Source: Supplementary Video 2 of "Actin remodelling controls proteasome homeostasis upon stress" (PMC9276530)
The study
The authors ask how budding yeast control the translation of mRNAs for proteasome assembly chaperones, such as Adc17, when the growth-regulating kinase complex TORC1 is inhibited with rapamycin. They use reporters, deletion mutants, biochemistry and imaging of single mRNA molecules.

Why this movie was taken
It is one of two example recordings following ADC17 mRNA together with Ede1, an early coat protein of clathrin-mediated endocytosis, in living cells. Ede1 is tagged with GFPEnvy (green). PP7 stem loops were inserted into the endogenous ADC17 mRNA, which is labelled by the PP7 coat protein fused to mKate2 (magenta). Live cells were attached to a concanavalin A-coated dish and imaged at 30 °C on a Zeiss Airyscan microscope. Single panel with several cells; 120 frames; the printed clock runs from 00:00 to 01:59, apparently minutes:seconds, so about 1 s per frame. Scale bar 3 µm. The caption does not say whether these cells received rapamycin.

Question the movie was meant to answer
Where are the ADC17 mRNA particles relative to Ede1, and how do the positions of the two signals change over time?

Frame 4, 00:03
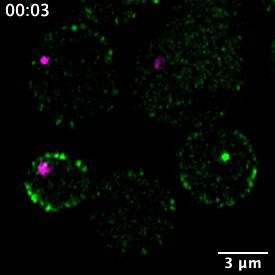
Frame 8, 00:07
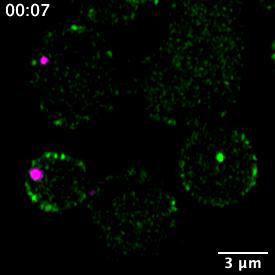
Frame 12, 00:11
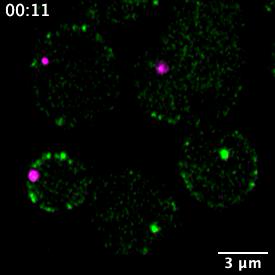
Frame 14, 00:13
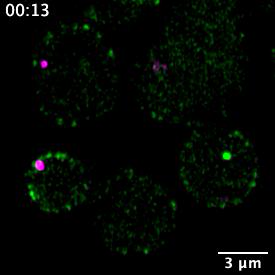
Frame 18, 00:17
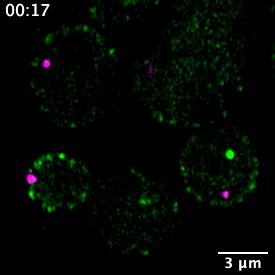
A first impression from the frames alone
Very mobile dense Ede1 body that roams the cell interior and carries no detectable ADC17 mRNA. Seen: a dense Ede1 body shows inside this cell and shifts by about 1 µm or more between many one-second views. It blurs to a soft patch (for example 00:32, 00:37, 01:01, 01:49), vanishes and sharpens elsewhere, as a single body moving in depth would. Notes give a median step of about 0.7 µm per second, against about 0.14 µm for the body in the lower-right cell. Known: an endocytic coat is fixed to the plasma membrane and assembles over many seconds, so this is not one. Inference: dense cytoplasm should slow a body of this size, so it may be inside a watery compartment such as the vacuole after autophagy. A cytoplasmic condensate being carried or stirred, or several bodies mistaken for one, remain possible. Long life inside a vacuole would be unexpected, because autophagic bodies normally break down quickly.

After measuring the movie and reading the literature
Ede1 body roams freely inside one yeast cell
In one yeast cell out of nine examined, a 0.45 µm clump of the endocytic protein Ede1 wanders through a zone about 3 µm wide, roughly a hundred times more freely than a similar-looking clump in a neighbouring cell, but whether it floats in the vacuole was not tested.

What could not be tested comes first. There is no vacuole marker, viability stain, 3D tracking or autophagy mutant in these files, and the one proxy, a dark or sharply bounded compartment around the track, did not support a vacuole. The behaviour is in 1 of 5 cells scored here and 0 of 4 in Video 1.

The observation itself holds. An endocytic coat should stay on the plasma membrane, but in the lower-middle cell one dense Ede1 body moves a median 0.71 µm per second. It is sharp in 54 of 120 frames, blurred in 21 and out of view in 45, and two are never seen together. That it is the same body after each gap is inferred. A body of similar apparent size, 0.45 µm, in the lower-right cell moves 0.14 µm per second. Saturation hides brightness differences.

The motion looks like diffusion in a closed space. Displacement rises for a few seconds and then levels off unevenly, and depth is reshuffled within about a second. A simulated Brownian particle in a sphere fits the sharp detections with D about 0.3 µm²/s and centre radius about 1.4 µm; adding blurred detections keeps that D but the fit is poor. The slow body has D about 0.003 µm²/s. No mRNA-like spot rides on the body. Its faint magenta-compatible signal, under a tenth of an mRNA spot, equals that on the slow body, so weak mRNA signal, bleed-through and compression cannot be separated.

Where it moves is inference. A fluid a few times thicker than water, in a zone about 3 µm wide, suits a vacuole, and vacuoles of 1-4 µm with 0.5 µm autophagic bodies are known. Ede1 deposits are known autophagy cargo. Against this, the zone is not dark like the GFP-poor hole in the upper-left cell, the strain lists no protease or ATG15 deletion, and wild-type autophagic bodies are reported to vanish almost at once. GFP-filled lumens may exist in the upper-right cell, but those lobes are unidentified. A damaged cell with thin cytoplasm is the main rival.

The source passages and figures I opened do not mention the body; several other figures were not opened. The nearest paper, PMC9064294, already has large Ede1 condensates, including rare ones in wild type. What is left as new is the measured free, confined motion of one such body in one cell. I put the vacuole at about 50%.

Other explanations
1. Cytoplasmic Ede1 condensate in an unusually fluid, dying or osmotically disturbed cell: about 33%. For: background in the zone is like or brighter than its surround; one cell only; viability untested. Against: 100-fold mobility gap to a similar-looking body; cortical Ede1 spots stay fixed in this cell.
2. Condensate attached to a moving organelle or actively stirred: about 9%. For: thick unmarked cell. Against: no sustained runs seen; step autocorrelation -0.29 (sharp, n=14) and -0.11 (all, n=31), which is few data.
3. Several bodies taken for one: about 3%. For: identity across gaps is inferred. Against: no double detection in 75 visible frames.
4. Green granule that is not Ede1 (for example autofluorescent): about 4%. For: no untagged control. Against: looks like the lower-right green body in size and saturated signal.
5. Drift, focus jitter or repeated frames: about 1%. Against: no identical adjacent frames; the neighbouring body stays slow. Non-adjacent repeats were not tested.

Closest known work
Nearest: PMC9064294 (opened by passages): large, long-lived liquid Ede1 condensates under overexpression or in 3×ΔEA, and a small fraction of wild-type cells with larger condensates; moving condensates were excluded from FRAP averaging. Same: large Ede1 bodies, also in wild type, and some movement. Left as new: measured free, confined diffusion of one such body in one cell.
PMC11821514 and PMC12674472, opened by passages: Ede1 deposits are cleared by selective autophagy after rapamycin. Same: a route to the vacuole. Differs: no freely moving intravacuolar body in the passages read. Wilfling 2020, cited there, was not opened and could contain one.
PMC10792233, opened by passages: same topic and Ede1 phase separation; full-length protein in cortical puncta, central domains in large cytoplasmic puncta; no roaming in passages read.
PMC9700044, opened: autophagic bodies about 500 nm, lost almost at once in wild type, kept in atg15Δ. Differs: this strain is not atg15Δ.
PMC9996311, opened: 50-150 nm particles are subdiffusive in yeast cytoplasm; no absolute D found.

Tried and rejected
- Phase-correlation drift correction gave inconsistent shifts; replaced by a linear 5 and 9 px drift from fixed cortical spots.
- Loose-threshold tracking gave larger steps (0.97 µm) and double detections, at fixed cortical sites by position; redone in a check.
- Vacuole outline from background: came out against a dark compartment, and the bright zone may be haze.
- Repeat in Video 1: failed, 0 of 4 cells.
- My earlier reading that matched red and blue meant a white artefact was withdrawn, because magenta is itself red plus blue.
- Searches for autophagic-body Brownian motion, vacuolar granules and lumen diffusion found no matching measurement.

